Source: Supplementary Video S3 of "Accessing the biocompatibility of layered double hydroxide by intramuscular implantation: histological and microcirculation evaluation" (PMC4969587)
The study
The authors implant compacted tablets (5 mm diameter, 2 mm thick) of layered double hydroxide (LDH), either Mg2Al-Cl or Zn2Al-Cl, between the external and internal muscle layers of the abdominal wall of adult female Wistar rats. They examine the tissue 7 and 28 days later by histology and live microcirculation imaging, with sham-operated rats as controls.

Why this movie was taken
It is the Zn2Al-Cl, day 7 recording of the microcirculation series. The muscle over the tablet was filmed in the living, anaesthetised rat by Sidestream Dark Field (SDF) videomicroscopy, which lights the tissue with pulsed polarised green LED light. There is no fluorescent label; the image is greyscale, and red blood cells look dark because haemoglobin absorbs green light. Single panel, recorded in real time; each frame covers about 1 mm2 containing muscle microvessels. No clock or scale bar is visible in the frames supplied, and the frame interval is not stated.

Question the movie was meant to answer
What is the state of the microvessels and of the blood flow in the muscle over a Zn2Al-Cl tablet 7 days after implantation?

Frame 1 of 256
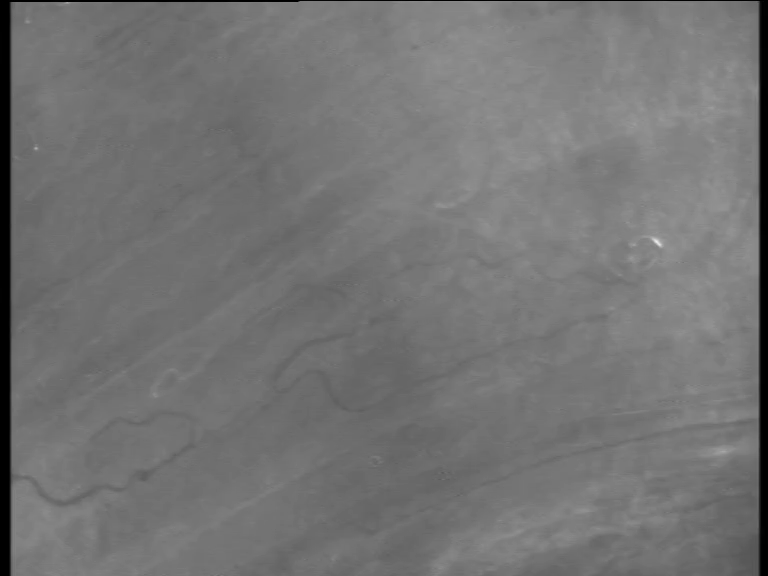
The external abdominal muscle is being perfused here over a Zn2Al-Cl tablet placed seven days earlier. Normally, arterioles feed long capillaries that run parallel to the muscle fibres. Red cells pass through them nearly in single file, delivering oxygen, and drain into venules. Haemoglobin makes the contrast, so a vessel shows only where it holds red cells; its wall, plasma and any empty capillary stay invisible. The recording asks whether flow persists beside the implant, or whether vessels have stalled, leaked or remodelled.

In this frame, the fibres run obliquely as faint parallel bands, and a few thin vessels carry red cells. One, near the lower edge, follows the fibres almost straight. Another winds across the muscle in bends and splits into a closed loop, with a small dark swelling near where the branches rejoin. Such tortuosity could reflect angiogenic remodelling, which in other healing wounds is driven by macrophage VEGF around this time, but slack in relaxed muscle or normal connective-tissue vessels could also explain it. The blurred stretches probably lie deeper or out of focus. I see no obvious large pool of escaped blood. A single frame cannot show whether the red cells are moving, so flow remains to be judged.

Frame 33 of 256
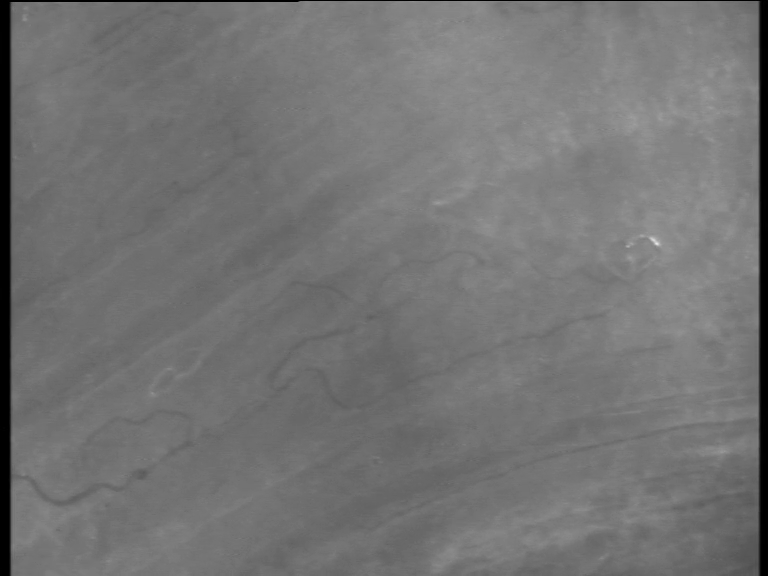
The microvessels hold their layout over this interval, and most stay filled with red cells: the winding vessel, its loop and the straight vessel along the fibres keep the same paths and similar calibre. This argues against abrupt constriction or spreading haemorrhage, but a continuously dark vessel could hold either flowing or stalled blood.

In the central muscle, an arching vessel and a short segment beside it become clearer, as does a thin vessel farther up along the fibres. Red cells may have entered these segments, since muscle capillaries are known to fill intermittently. However, nearby non-vascular structures also sharpen, so a small focus shift is the likelier cause, and I would not call this recruitment. The dark swelling on the loop stays in place, so it is not a cell cluster travelling downstream; it could be a vessel turning in depth, a local dilation or lodged red cells. I cannot follow a red-cell gap from frame to frame, so flow speed and direction remain unresolved.

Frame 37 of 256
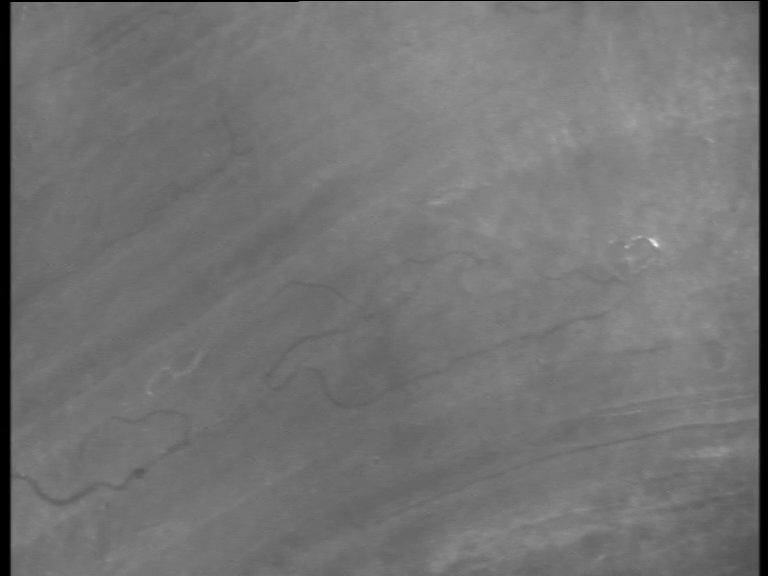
The muscle keeps its microvessels filled with red cells over these few frames, with no sign of abrupt narrowing or leakage. The winding vessel's lower bend now reads as continuous with the vessel rising obliquely along the fibres, so they are probably one path that leaves and rejoins the fibre direction. The short segment beside the arch can also be traced down toward the winding vessel, suggesting a junction, though they could simply cross at different depths.

The near limb of the arch and the outer limb of the small loop fade while other segments sharpen. A plasma gap or an empty stretch could do this, but pale non-vascular structures change at the same time, so slight tissue movement through the focal plane is likelier. With the outer limb this faint, "closed loop" in my first note was too firm. The swelling stays fixed to its vessel. I cannot follow red-cell gaps along any vessel, so flow remains unproven.

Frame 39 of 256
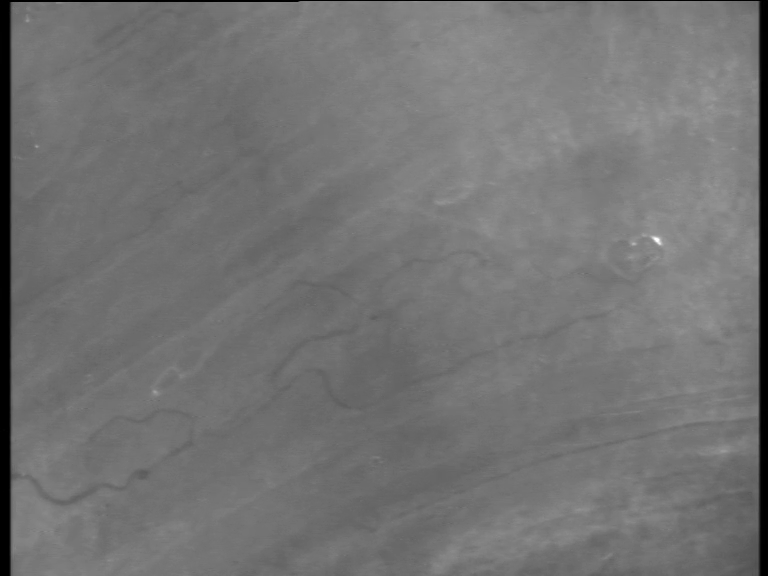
The abdominal muscle probably shifted slightly here, carrying its microvessels with it, rather than changing its perfusion. The winding vessel's turn, the small loop and the dark swelling all move a short way in the same direction, while the straight vessel near the lower edge barely moves. Breathing or a weak muscle movement could cause this uneven displacement. The swelling moves with its vessel, so this is not red cells travelling downstream.

The loop's limb nearest the winding vessel is now clearer and joins the vessel bearing the swelling, but its far end still fades into the muscle, so a closed loop remains unproven. The winding vessel's lower bend thins out where it meets the oblique vessel, having been continuous until just before. A passing plasma gap could do this, but the vessel beside the bright ring fades too, so a change in depth is likelier. I cannot follow any gap along a vessel, so flow remains unresolved.

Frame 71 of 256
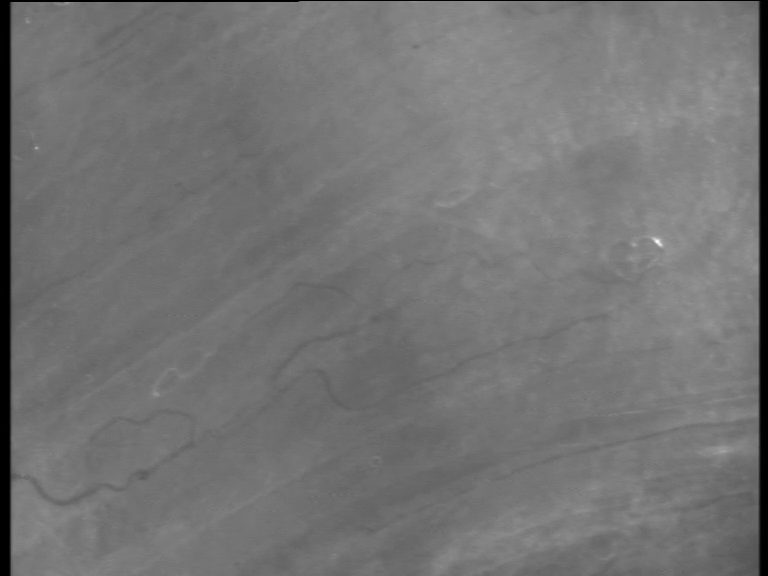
Red cells are flowing through at least one capillary over the tablet. In the straight vessel near the lower edge, a pale gap enters the dark red-cell column at the start of this interval and advances along the fibres, from the loop's side of the field toward the bright ring's side, with red cells ahead of it and behind it. The gap is probably plasma between two red-cell trains, and it marks the direction of flow. It covers about 0.18 mm in 32 frames, roughly 0.14 mm per second if the frame covers 1 mm2 and the video runs at 25 frames per second, and it slows toward the end. Resting rat spinotrapezius capillaries averaged 0.24 mm per second (PMC8087980), so this is plausible for muscle at rest.

The rest of the network keeps its courses. The winding vessel's upper limb runs into the short segment beside the arch, and the arch bends toward the same point, which suggests a junction, although vessels crossing at different depths could look alike. A faint vessel also links the loop to the winding vessel along the fibres. The swelling stays on its vessel. I can follow no gap in the winding vessel, arch or loop, so flow there is not yet shown.

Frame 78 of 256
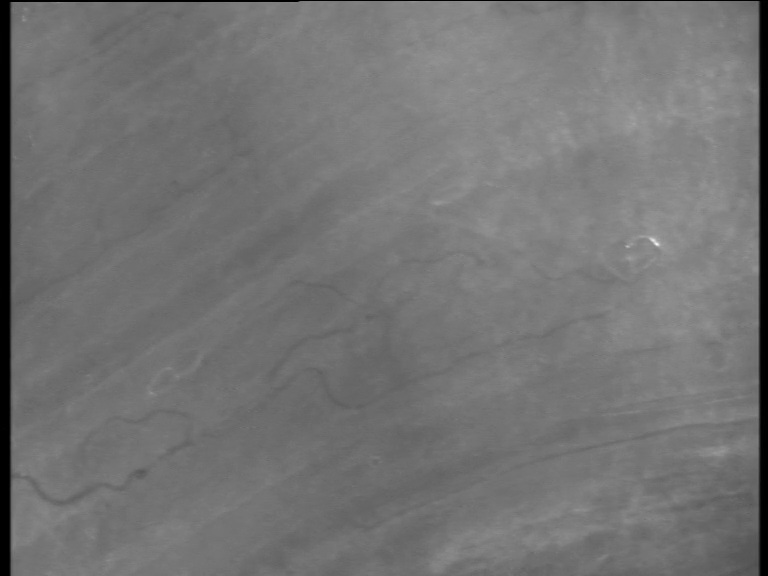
The plasma gap in the straight capillary keeps moving toward the bright ring's side, but at only about half its earlier speed, covering some 0.015 mm in seven frames. The red cells on both sides of it advance with it, so flow has slowed rather than stopped. Red-cell speed in single capillaries is known to vary from second to second with arteriolar tone and with the resistance of the cells in line; which of these acts here I cannot tell. The slowing began before the muscle started to shift, so tissue movement did not simply create it.

From about frame 75 the muscle moves through the focal plane again. The winding vessel's lower bend runs unbroken into the oblique vessel, which supports a single path, while the winding vessel's upper limb, the loop's limb nearest it and the vessel beyond the swelling become patchier. The bright ring changes over the same frames, so depth explains this better than plasma gaps. The swelling stays on its vessel, no blood spreads, and flow in the winding vessel and loop is not shown.

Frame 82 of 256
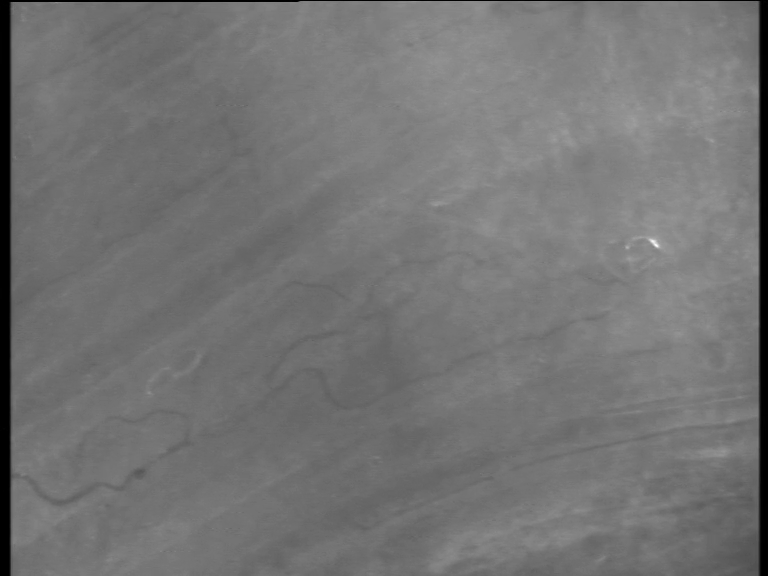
The muscle reaches the far point of a short movement through the focal plane, about 45 frames after the similar shift earlier, then begins to return. The short dark segment where the arch ends pales, the thin vessel above the winding one falls short of it, and the stretch leading to the bright ring fades, while the arch's near limb and both limbs of the loop become easier to trace. Whole fields of vessels and bloodless structures change together, so depth explains the patchiness, not passing plasma gaps. At 25 frames per second the two shifts are about 1.8 seconds apart, which suggests slow breathing under anaesthesia lifting the abdominal wall.

The straight capillary still flows: its plasma gap creeps on by about 0.01 mm toward the ring's side, keeping the slower pace. The swelling remains fixed on its vessel, no blood spreads, and no gap can be followed in the winding vessel or loop.

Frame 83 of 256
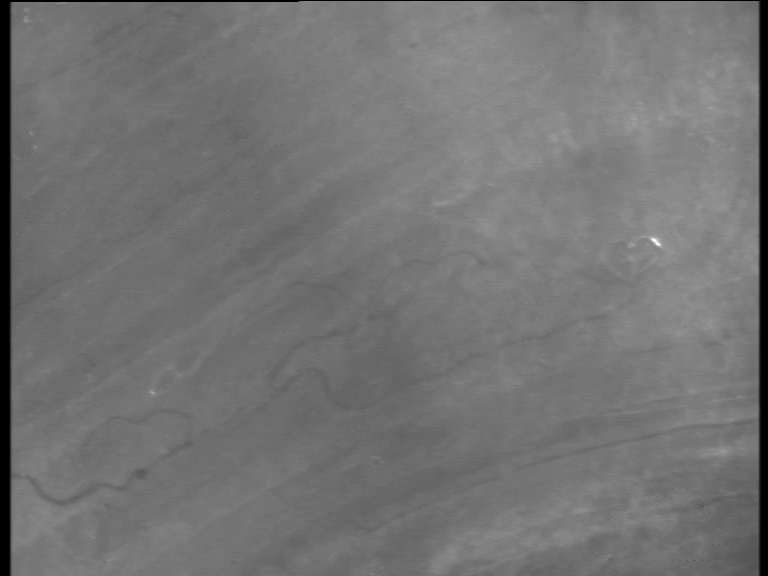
The muscle springs back toward its resting depth within this one frame, with no change in perfusion. The loop and swelling move together by about 2 micrometres as the arch's near limb fades, the winding vessel's lower bend thins and the thin vessel above it darkens. The pale folded structure near the loop, which holds no visible red cells, changes from a bright line to a dark-edged outline at the same moment, so a depth change explains all of these best.

Speed supports this: muscle capillary red cells usually travel well under 1 mm per second, so in one video frame they could not refill such long stretches of several vessels. A slow movement out and a quick return would fit a breath.

In the straight capillary the plasma gap remains open between its two red-cell trains, so that vessel is still perfused even though one frame is too short to show its advance. No blood spreads.

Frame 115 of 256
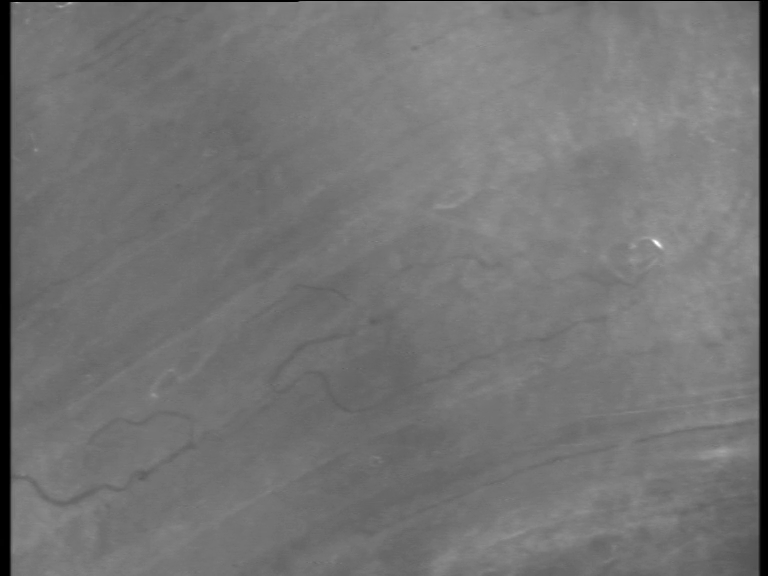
The straight capillary near the lower edge regains its pace. Its plasma gap moves steadily on along the fibres toward the bright ring's side, with dark red-cell column ahead of it and behind it, while the pale streaks beside the vessel barely move. It covers roughly 0.15 to 0.2 mm in 32 frames. If the video runs at 25 frames per second, that is about 0.14 mm per second, again twice the speed during the slow spell just before. The vessel therefore slowed and recovered within about a second without stopping or reversing, the kind of variation known in resting muscle capillaries.

The muscle has settled back to its resting depth and stays almost still, so these are good frames in which to look for flow elsewhere. The winding vessel and loop show no comparable travelling gap: an unbroken dark column could be flowing or stalled. The arch fades again, probably through focus. The swelling stays on its vessel and no blood spreads.

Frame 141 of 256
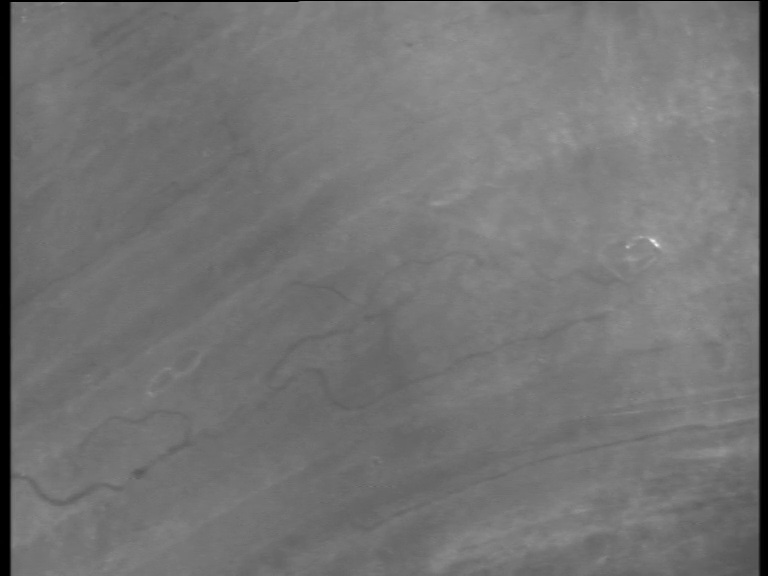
Red cells are now seen to flow through the loop and the vessel with the swelling. Around frame 122 a small plasma gap appears at the far end of the loop's outer limb. It runs around the limb in about ten frames, turns down the near limb, enters the wider vessel at the junction and passes the swelling at about frame 138. The flow thus runs from the loop past the swelling and on toward the edge of the field. If the frame covers 1 mm2 and the video runs at 25 frames per second, the gap travels at about 0.6 mm per second in the loop and 0.3 mm per second in the wider vessel. A narrow vessel emptying into a wider, slower one suggests drainage toward a venule.

The swelling pales as the gap goes through and darkens afterwards, so it is an open part of the blood path, not a plug of lodged cells. Pressure alone cannot drive blood round a closed ring, so the outer limb is probably fed from deeper tissue.

In the straight capillary the first plasma gap continues at about the same pace almost to the edge of the field, and red cells refill the vessel behind it. The muscle begins another breath-like shift near the end. No gap is seen in the winding vessel.

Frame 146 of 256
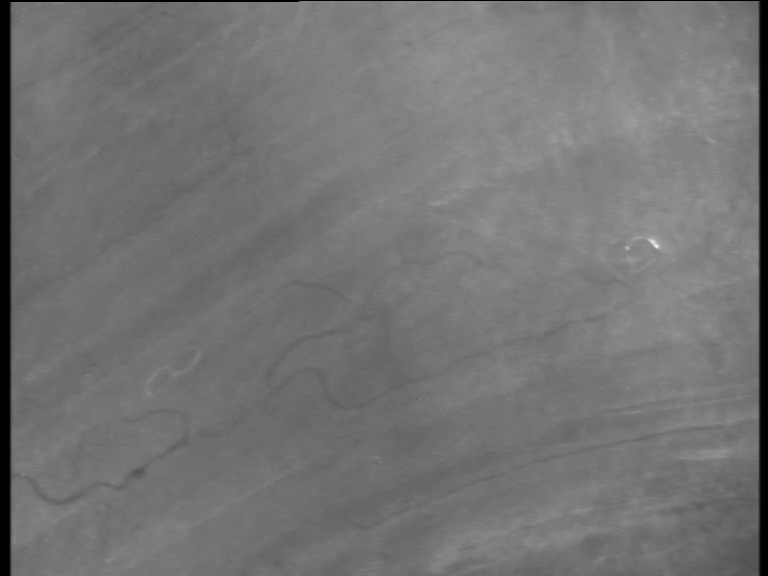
Plasma gaps keep travelling through the loop and its draining vessel while the muscle moves out of its resting depth. The gap that passed the swelling runs on away from it toward the edge of the field: the red-cell column is broken just beyond the swelling at first, the break then lies farther along, and the stretch beside the swelling refills with red cells. A second gap has entered the far end of the loop's outer limb, and travels along it, which breaks up that limb. The same vessel can therefore carry several red-cell trains in quick succession, separated by plasma.

The pale folded structure closes to a single line, the arch's near limb fades and the thin vessel above the winding one can be traced farther. These vessels show no travelling gap and change with bloodless tissue, so depth explains them. The swelling becomes compact and dark as red cells fill it again, though the depth change may add to this. In the straight capillary the gap reaches the edge of the field. No blood spreads.

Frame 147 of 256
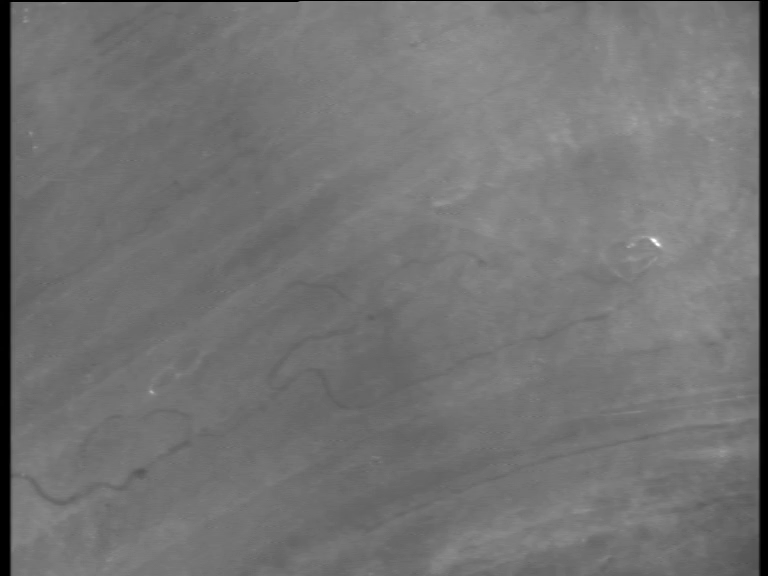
The muscle starts back toward its resting depth while red cells go on flowing in the loop and its draining vessel. In this one frame the plasma gap in the loop's outer limb advances about 0.03 mm toward the junction, and the earlier gap moves on by about 0.01 mm in the wider vessel beyond the swelling. Both go the same way as before, and the faster step in the narrower limb fits the same blood passing on into a larger lumen.

The pale folded structure reopens into an outline and the arch pales, both through depth. The red-cell column thins again on the loop's side of the swelling, where no gap has yet arrived, so this too is probably depth. The small dark point where the arch ends could be a vessel turning in depth; I cannot follow it downstream.

This is the third such excursion, about 64 frames after the second, or 2.6 seconds at 25 frames per second. Heart rates near 320 per minute in anaesthetised Wistar rats would repeat about every five frames (PMC8144325), so breathing fits far better than arterial pulsation. No blood spreads.

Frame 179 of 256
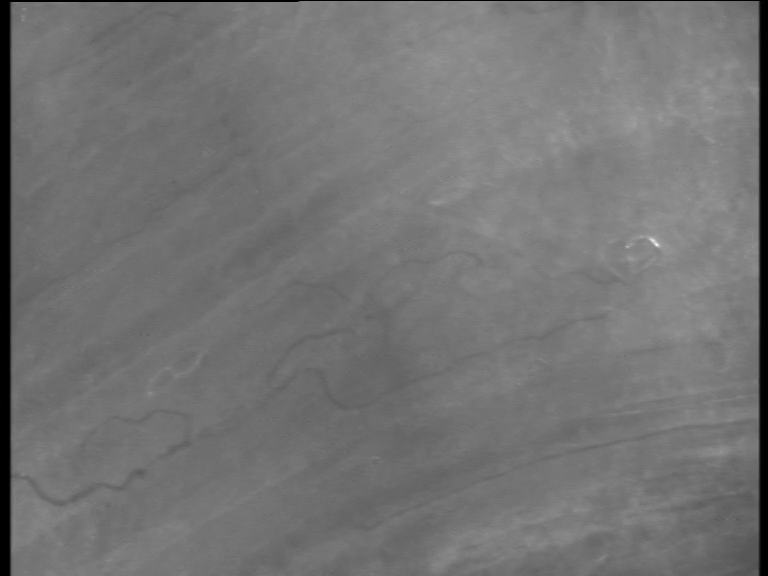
A series of plasma gaps passes through the loop and out past the swelling, showing sustained flow in one direction. The second gap reaches the junction at about frame 152; two more enter the far end of the outer limb and reach it at about frames 163 and 173. Each crosses the limb in about ten frames and then the wider vessel more slowly. The spacing, about 0.4 to 0.8 seconds at 25 frames per second, shows red cells arriving in separate trains, which is known in capillaries with uneven red-cell supply and does not mean stop and start: speed hardly changes from one gap to the next.

The swelling pales briefly as each gap goes through, including near the end of the interval, and darkens between them. It is therefore a perfused bend, overlap or small dilation, not a packed red-cell plug. The gap in the straight capillary has left the field, but faint texture in its column still drifts the same way at about the same speed.

Only in the last few frames does another breath-like shift make the arch's hooked end and a curved vessel near the upper edge traceable, so capillary recruitment is unlikely. The winding vessel shows no travelling gap.

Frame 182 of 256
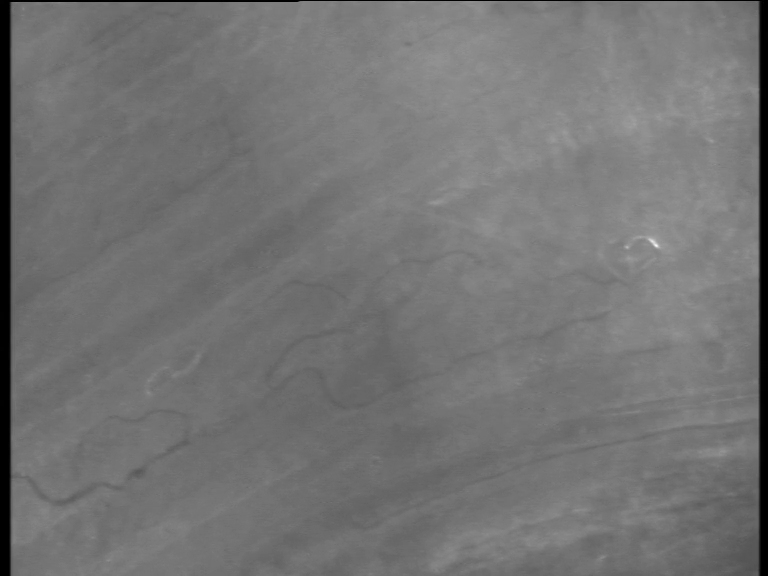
The last of the plasma gaps passes through the swelling in these three frames. At the start the red-cell column is broken on the loop's side of the swelling. The break then enters the swelling, which pales, and by the end the stretch behind it is filled again almost unbroken toward the loop while the swelling regains its compact darkness. This is the same sequence as with the earlier gaps, so it is flow away from the loop, with the swelling as an open part of the path. The gap does not visibly pause there, which argues against a large sac, though a small dilation remains possible.

The muscle meanwhile moves to the far point of its breath-like shift. The pale folded structure narrows to a single line, the arch loses its hooked far end, and the short dark segment beside it and the curved vessel near the upper edge fade. Losing these so soon after they appeared supports depth over recruitment. The straight capillary stays filled, and no blood spreads.

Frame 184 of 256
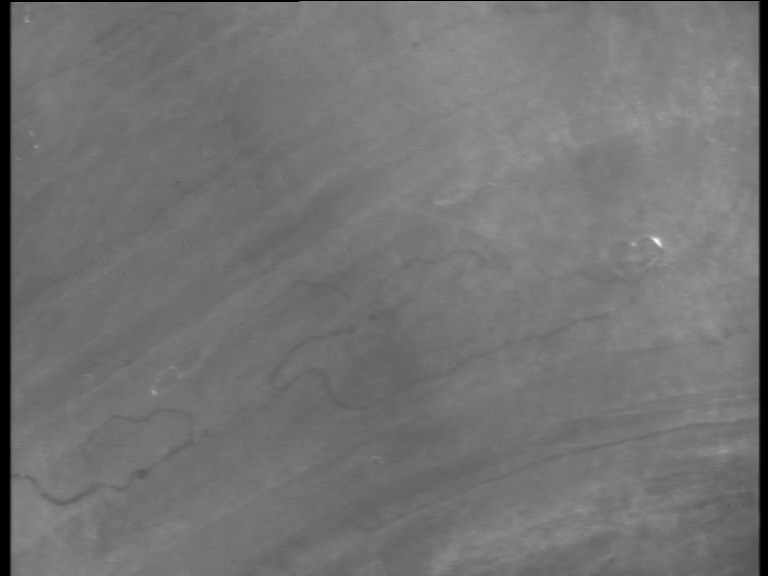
The muscle moves quickly back toward its resting depth while the vessel below the swelling still carries plasma gaps. The last gap has left the swelling and runs on toward the edge of the field, with another just ahead of it, and red cells fill the swelling behind them. Flow from the loop past the swelling thus continues through the tissue movement.

The pale folded structure reopens into an outline as the arch's far limb becomes traceable toward the small dark point and its near limb fades. The vessel beside the bright ring can be followed farther toward the thin vessel above the winding one; the two may be one capillary, but a short stretch between them stays invisible.

This is the fourth excursion, about 37 frames after the third, or 1.5 seconds at 25 frames per second. The intervals vary between about 1.5 and 2.6 seconds, much too slow for a rat's heartbeat, and the fast return is part of one excursion, not a cycle of its own. Slow, irregular breathing is the likeliest cause. The straight capillary stays filled and no blood spreads. The winding vessel shows no gap, so its flow remains unresolved.

